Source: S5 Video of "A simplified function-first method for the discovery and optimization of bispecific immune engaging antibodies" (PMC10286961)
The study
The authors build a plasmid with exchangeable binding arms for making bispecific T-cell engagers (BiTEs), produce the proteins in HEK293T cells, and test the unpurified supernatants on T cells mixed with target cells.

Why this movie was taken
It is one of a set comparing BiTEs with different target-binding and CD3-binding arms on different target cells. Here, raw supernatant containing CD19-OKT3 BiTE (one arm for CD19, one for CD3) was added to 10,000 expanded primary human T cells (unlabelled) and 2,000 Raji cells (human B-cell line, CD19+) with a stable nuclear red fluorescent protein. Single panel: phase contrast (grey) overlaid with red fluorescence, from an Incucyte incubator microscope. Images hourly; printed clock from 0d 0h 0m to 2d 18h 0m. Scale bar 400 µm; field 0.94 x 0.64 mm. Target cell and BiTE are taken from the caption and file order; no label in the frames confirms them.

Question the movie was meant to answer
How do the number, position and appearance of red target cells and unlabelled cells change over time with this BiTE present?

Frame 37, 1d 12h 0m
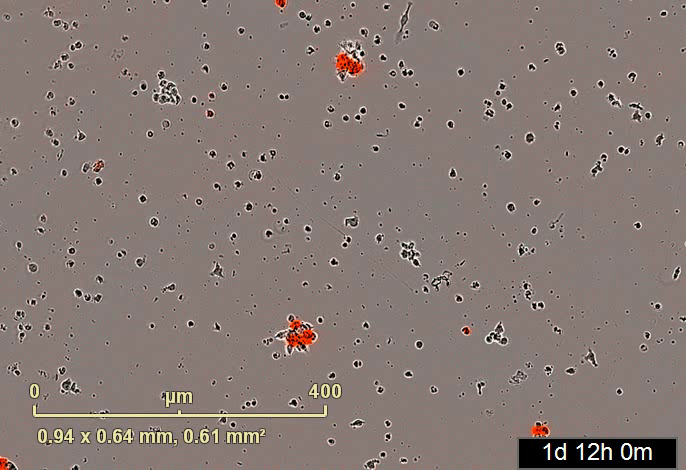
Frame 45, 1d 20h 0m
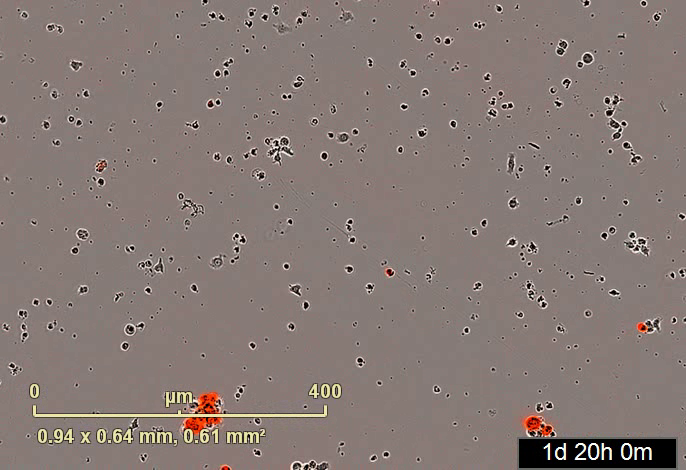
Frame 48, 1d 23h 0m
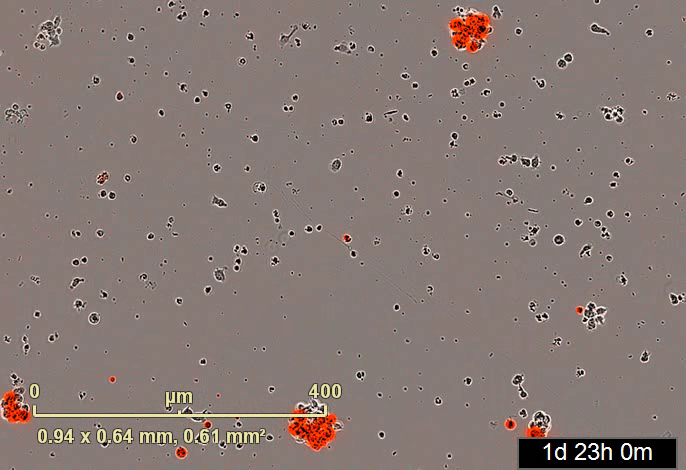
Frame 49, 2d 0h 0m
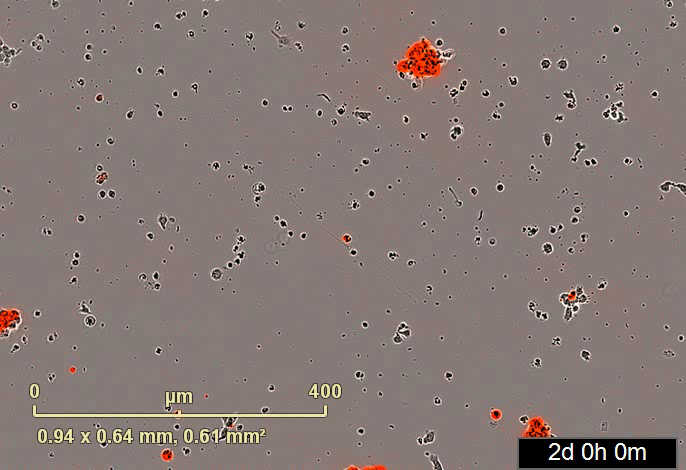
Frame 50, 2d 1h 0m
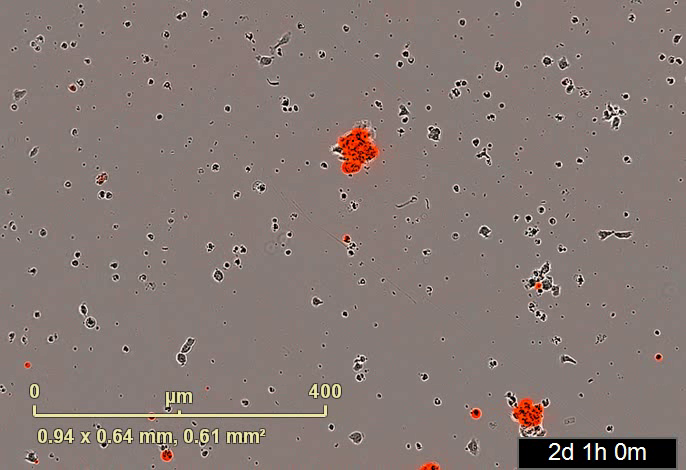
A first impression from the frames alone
A half-size labelled Raji body stays compact, undivided and labelled for about 31 h while creeping steadily in one direction. Seen: after leaving its T-cell cluster, the body can be followed to 66 h. It moves almost steadily left and slightly up, roughly 0.5 mm in total, passes several unlabelled cells, and never divides or obviously breaks up. It keeps clear label, whereas the granular cell seen from 53-54 h fades in place within about 12 h. Established: dying cells usually leak or degrade nuclear protein after membrane failure. Inference: the notes' 'corpse' reading is not the only one. It could be a shrunken but sealed apoptotic body, or a living, growth-arrested Raji cell that survived a sublethal T-cell hit. A survivor of that kind would count as a live target. Identity across hourly gaps is probable, not proven.

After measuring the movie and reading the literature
One small red Raji body drifts undivided 31 hours
One shrunken red tumour-cell body leaves a group of T cells and travels about half a millimetre over 31 hours without dividing or losing most of its label, but without a test for life or death, and with a partly similar cell in a control well, the movie cannot say whether it is dead or alive.

The decisive tests cannot be run: no file carries a viability, caspase or cell-cycle signal. Whether this body is dead or alive, and whether a T cell hit it, stays untested.

What is seen is one body. In the active CD19-OKT3 well a small red body sits with T cells from frame 32 and comes free at frame 36. It was found in 32 of 32 images to frame 67. No other substantial red object came within 120 um and steps never exceeded 46 um, so it is one object. It ends 497 um away, mostly leftward, on a 652 um path. The motion is persistent but not steady, with pauses of hours. It does not divide or break up, and loses about 16% of its red signal. Its diameter is 13.2 um, close to a round unlabelled cell, against 16.5 um for early Raji, and it carries 35-40% of their signal. It was already small when first seen.

The reading of a sealed or surviving cell leans on lasting label. But a granular, disrupted red body in the same field kept its weak label from frame 9 to 50. Label alone does not show life.

Motion does not settle it. Stage drift is negligible, and 26% of cell-size neighbours stayed put per hour against 1% by chance, so the whole field is not flowing; currents on loose objects were not measured. Long travel is rare: 2 of 18 small long-lived red tracks in four Raji movies, one in S5 and one in S6. That speaks against calling it mere background, and persistent motion fits crawling as well as carriage.

The S6 mover, with an inactive BiTE, has the same median diameter, is undivided, and went 344 um left in 22 h. It is not a full match: it is redder and brightens, so it may be alive. Another small S6 cell barely moved. In S8 a small red cell never divided and faded beside T cells at about 36-46 h. Small non-dividing red bodies therefore do not need redirected killing.

I favour a condensed remnant moved passively, at about 55%; a living arrested cell is a fair rival at about 35%. A survived T-cell hit has no direct evidence.

The paper plots pooled red area only, and its reviewer response declines lysis assays. Survival after T-cell contact is already shown with proper reporters. What remains is one long, ambiguous track, and it should not be generalised to other cells.

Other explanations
1. Living, growth-arrested or quiescent small Raji cell, crawling (about 35%). For: persistent motion, mostly stable label, intact round outline, the moving and brightening S6 cell. Against: small size, low label, no division. Survival of a sublethal T-cell hit is a further, untested step: the body was already small when first seen.

2. Stage drift or uniform current. Stage drift excluded (about 2 x 7 px net). A uniform current is unlikely: a median 26% of cell-size unlabelled objects stayed within 3 px per hour against 1% by chance, and a stuck red body moved 5 um. The same numbers mean most objects did not stay put, so a current acting on loose objects only remains possible and was not measured.

3. A T cell that carries or has engulfed the remnant (about 5-10%). For: T-cell size and persistent motion. Against: no separate partner stays attached in the enlargements. Not excluded.

4. Several objects joined into one track: excluded in practice.

5. Bleaching or display scaling: could change the 16% figure, not the track.

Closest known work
Nearest opened paper: PMC8410835. Cytotoxic T cells deliver sublethal damage, and 60-70% of single contacts with MEC-1/OVA B cells were followed by target survival; nuclear GFP leak in melanoma targets recovers in minutes to hours. Same: a target outliving T-cell contact. Differs: damage reporters prove the hit there; none here. What is left as new is only one 31 h track of an undivided labelled Raji body in a BiTE co-culture, without a cause.

PMC11956947 (opened): quiescent persister cells survive weeks of T-cell attack. Same: non-dividing survivor. Differs: melanoma models, viability and regrowth shown.

PMC6288192 (opened): apoptotic Jurkat cells progress to secondary necrosis, lysis measured at 4 and 16 h; no long tracking of single bodies.

PMC8289853, PMC7386628 and PMC12095279: search results only, not opened. The searches returned no report of this exact behaviour, which is weak evidence of absence.

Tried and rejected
Nearest-neighbour drift of unlabelled cells around the body: too few links, not used; replaced by the static-fraction test. Phase correlation gave unreliable large shifts; replaced by the displacement-histogram mode. Automatic tracking of other small red bodies at lower right failed or merged with clusters and is not relied on. The first reader's comparison with a cell fading from 53-54 h was not reproduced, so that contrast is untested. Linking the S6 mover to the small cell present from frame 1 needs one jump of about 76 um and is not assumed. Viability, caspase and cell-cycle tests cannot be run on these files.

